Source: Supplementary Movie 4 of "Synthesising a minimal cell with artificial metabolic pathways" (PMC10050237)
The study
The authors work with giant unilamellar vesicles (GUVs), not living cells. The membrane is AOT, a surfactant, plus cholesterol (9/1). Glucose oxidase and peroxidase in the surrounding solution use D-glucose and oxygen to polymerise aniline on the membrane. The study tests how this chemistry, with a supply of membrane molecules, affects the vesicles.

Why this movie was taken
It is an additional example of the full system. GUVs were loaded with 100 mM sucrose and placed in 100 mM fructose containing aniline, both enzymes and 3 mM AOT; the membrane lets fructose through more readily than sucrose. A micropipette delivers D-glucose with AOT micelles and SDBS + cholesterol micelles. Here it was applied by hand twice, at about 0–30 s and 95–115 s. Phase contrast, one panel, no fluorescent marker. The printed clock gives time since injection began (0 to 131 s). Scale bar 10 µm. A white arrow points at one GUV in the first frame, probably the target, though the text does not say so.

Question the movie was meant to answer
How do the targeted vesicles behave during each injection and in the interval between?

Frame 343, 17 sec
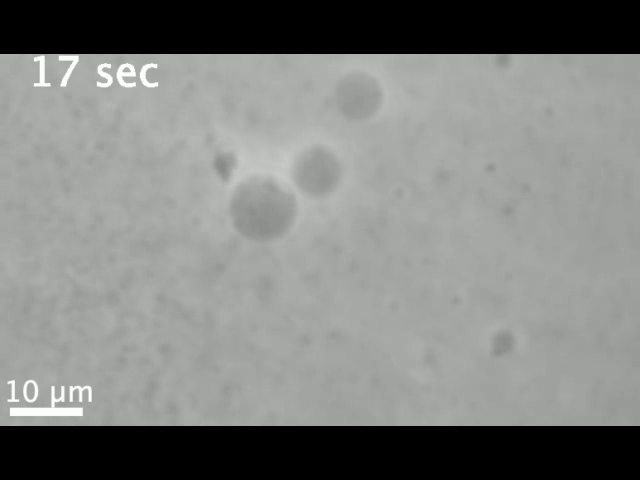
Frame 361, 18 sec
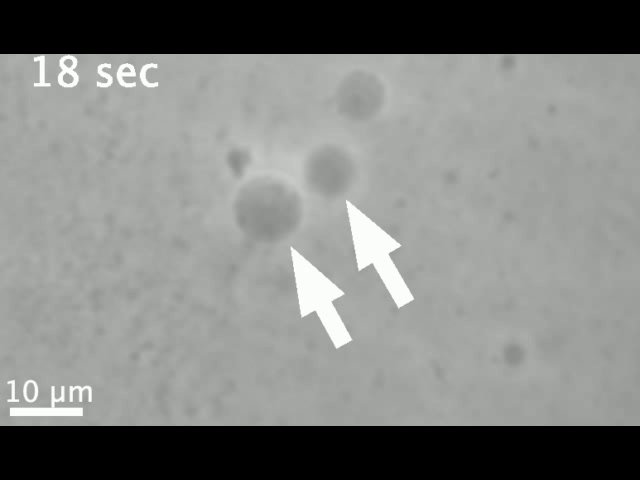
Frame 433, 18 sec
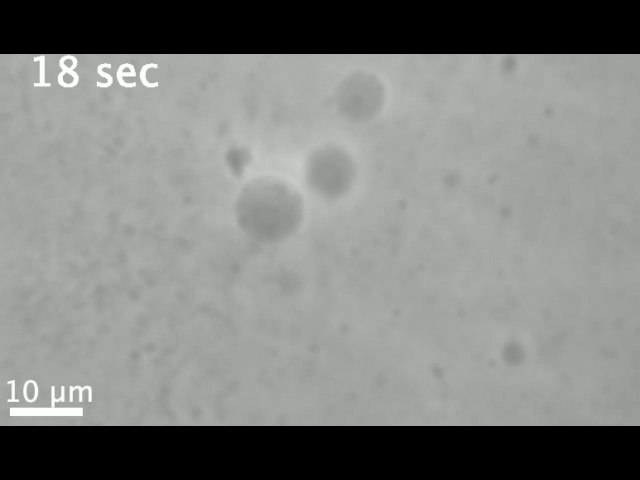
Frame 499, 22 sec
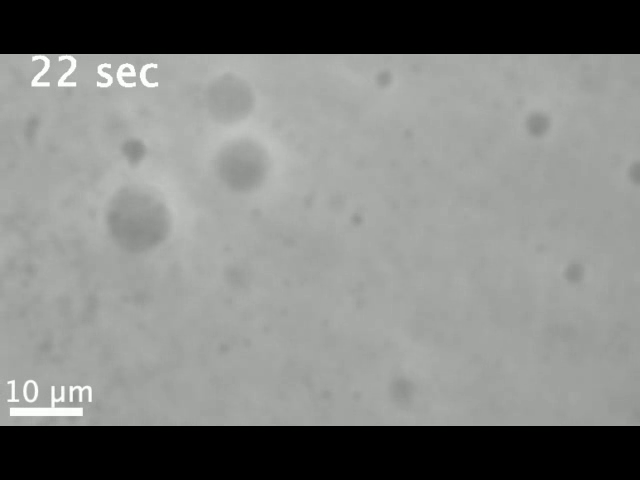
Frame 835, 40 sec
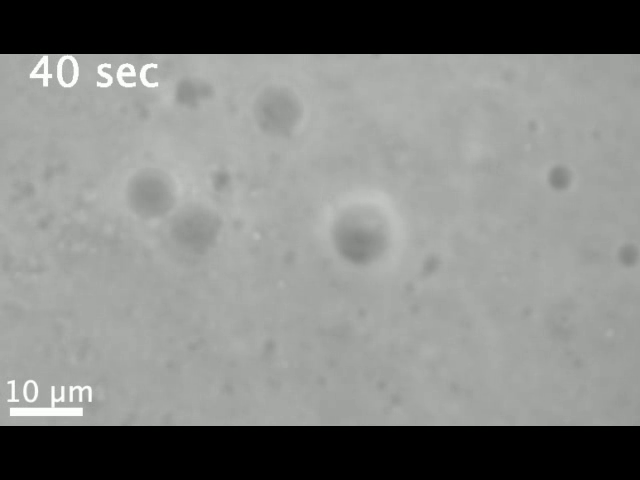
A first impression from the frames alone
Daughters swell strongly while the parent that made them does not. The first daughter goes from about 6.6 to 9 µm and overtakes its parent, and the second from about 5 to 8.4 µm, staying round. The target, in the same solution, holds near 8.5 µm and the third vesicle gains only about 10%. Fructose influx should act on all of them. There is also a paradox: a parent with enough spare area to bud should be free to swell. The parent may leak sucrose, the daughters may have inherited or captured more permeable or micelle-rich membrane, or injected material may reach them unequally.

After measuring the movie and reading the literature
Offspring vesicles swell while their parent stalls
In one movie, both offspring of an artificial vesicle swell strongly (the first nearly doubles in volume in about a minute) while their parent stays the same size; in a second movie one stalled vesicle later starts to swell.

The cause is untested: the movies have no lumen dye or membrane marker, and they cannot show how much volume leaves as small buds.

What is seen is a real difference between relatives. The vesicles hold sucrose, which cannot easily leave, in fructose, which enters with water. If all membranes were alike, every vesicle should gain diameter at nearly the same rate. In Movie 4, both daughters (2 of 2) swell and the parent (1 of 1) does not. The parent stays at 8.6-8.75 µm from 40 to 82 s. The second daughter grows from 6.7 to 8.3 µm. In 35 frames where both are sharp, its diameter rises from 0.79 to 0.95 of the parent's; an unmarked neighbour rises only to 0.84. Compared in its own best focus, the first daughter goes from 6.8 to about 8.5 µm.

Part of the first reader's claim fails. The 9 µm value is blur, and the first daughter draws level with its parent without clearly overtaking it. The second does overtake, later.

Movie 3 gives one partial repeat in four movies opened. One of three offspring holds its size from 116 to 161 s while its sister grows, then swells by 20% in diameter; the authors' Fig. 5b plots the stall from 67 s. But the other two then level off, so 'daughters swell, parents stall' is not a rule. Movie 5 shows no clear swelling, with very few sharp frames, and Movie 6 was not measured.

The paper's permeability predicts 5-6 nm/s of diameter for these sizes (value). The second daughter runs at 37 nm/s and the first at about 30 on average, though its late rate is uncertain. The parent is only about 0.2 µm short of prediction. The daughters' speed is thus the larger departure, which partly turns the first reader's paradox round. The calibration used membranes without cholesterol, SDBS or polymer, so higher permeability would not be surprising.

My preferred account, about 40%, is leakier growing membranes plus shedding of small buds by vesicles with excess membrane. Buds do appear near both stalled vesicles, but enough lost volume was not shown. Unequal uptake of injected material is a close rival, and sucrose loss from the Movie 4 parent is not excluded: it shrinks further after 83 s.

The source already plots one such stall, without comment in the passages read. Supplementary Fig. 6 gives sizes at birth only. This is a modest, real lead from one family plus one vesicle.

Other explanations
1. Unequal uptake of injected material or different membrane permeability alone, without bud shedding (about 30%). For: edge contrast rises in swelling vesicles (daughter 2: 37 to 59; daughter 1: 33 to 52) and not in the parent (37 to 39). Against: contrast also rises in Movie 2 (22 to 51) and changes with focus height and membrane polymer.
2. Parent lost its sucrose (about 18%). For: parent shrinks after 83 s and looks pale. Against: edge contrast does not fall to 82 s, but that gauge is not specific, so this is weak. 3a's recovery argues against it only for 3a.
3. Daughters were under-filled or under different tension at birth and relax quickly (about 7%). For: growth in 2b and 3b slows later. Against: they look round from the start.
4. Parent feeds daughters through a neck (about 3% for the late growth). Early parent loss is consistent with it at birth; later the parent does not shrink while daughter 2 grows, and daughter 1 is far away.
5. Focus artefact for the whole effect (about 2%): rejected by the same-frame test. It does explain the 9 µm value.

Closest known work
NEAREST, opened: PMC10050237 (source). Same system; its Fig. 5b already shows a flat larger sister beside swelling ones. What is left as new: the same contrast in Movie 4 with focus control, the parent's stall there, and the comparison of daughter rates with the paper's own permeability.
PMC12113545 (opened, passages): model of osmotic protocell growth; unequal daughters regrow to one division size, tense membranes take up lipid while relaxed ones stay fixed or shrink. Similar logic; theory, internal reaction, no sister-specific stall in the passages read.
PMC9224789 (opened, passages): review including AOT/polyaniline vesicle division; nothing on unequal sister swelling in the passages read.
PMC8252472 and PMC4598553 (not opened, openings only): division and regrowth by other mechanisms.

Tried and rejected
Ungated diameters: blurred fits lock on to an inner ring (4-6 µm) or halo (9+ µm). Movie 3 gated averages before 116 s failed for 3a and 3b in the same way. Edge contrast as a sucrose gauge: rises in Movie 2 without a sugar difference, so dropped. Neck transfer for late growth: parent does not shrink. Movie 5 top vesicle reads 10 to 13 µm with focus, unusable. My first 2b end value, 67 px, became 64 px on re-measurement. Eight literature searches showed no sister-specific stall in the returned openings; that is a limited search.

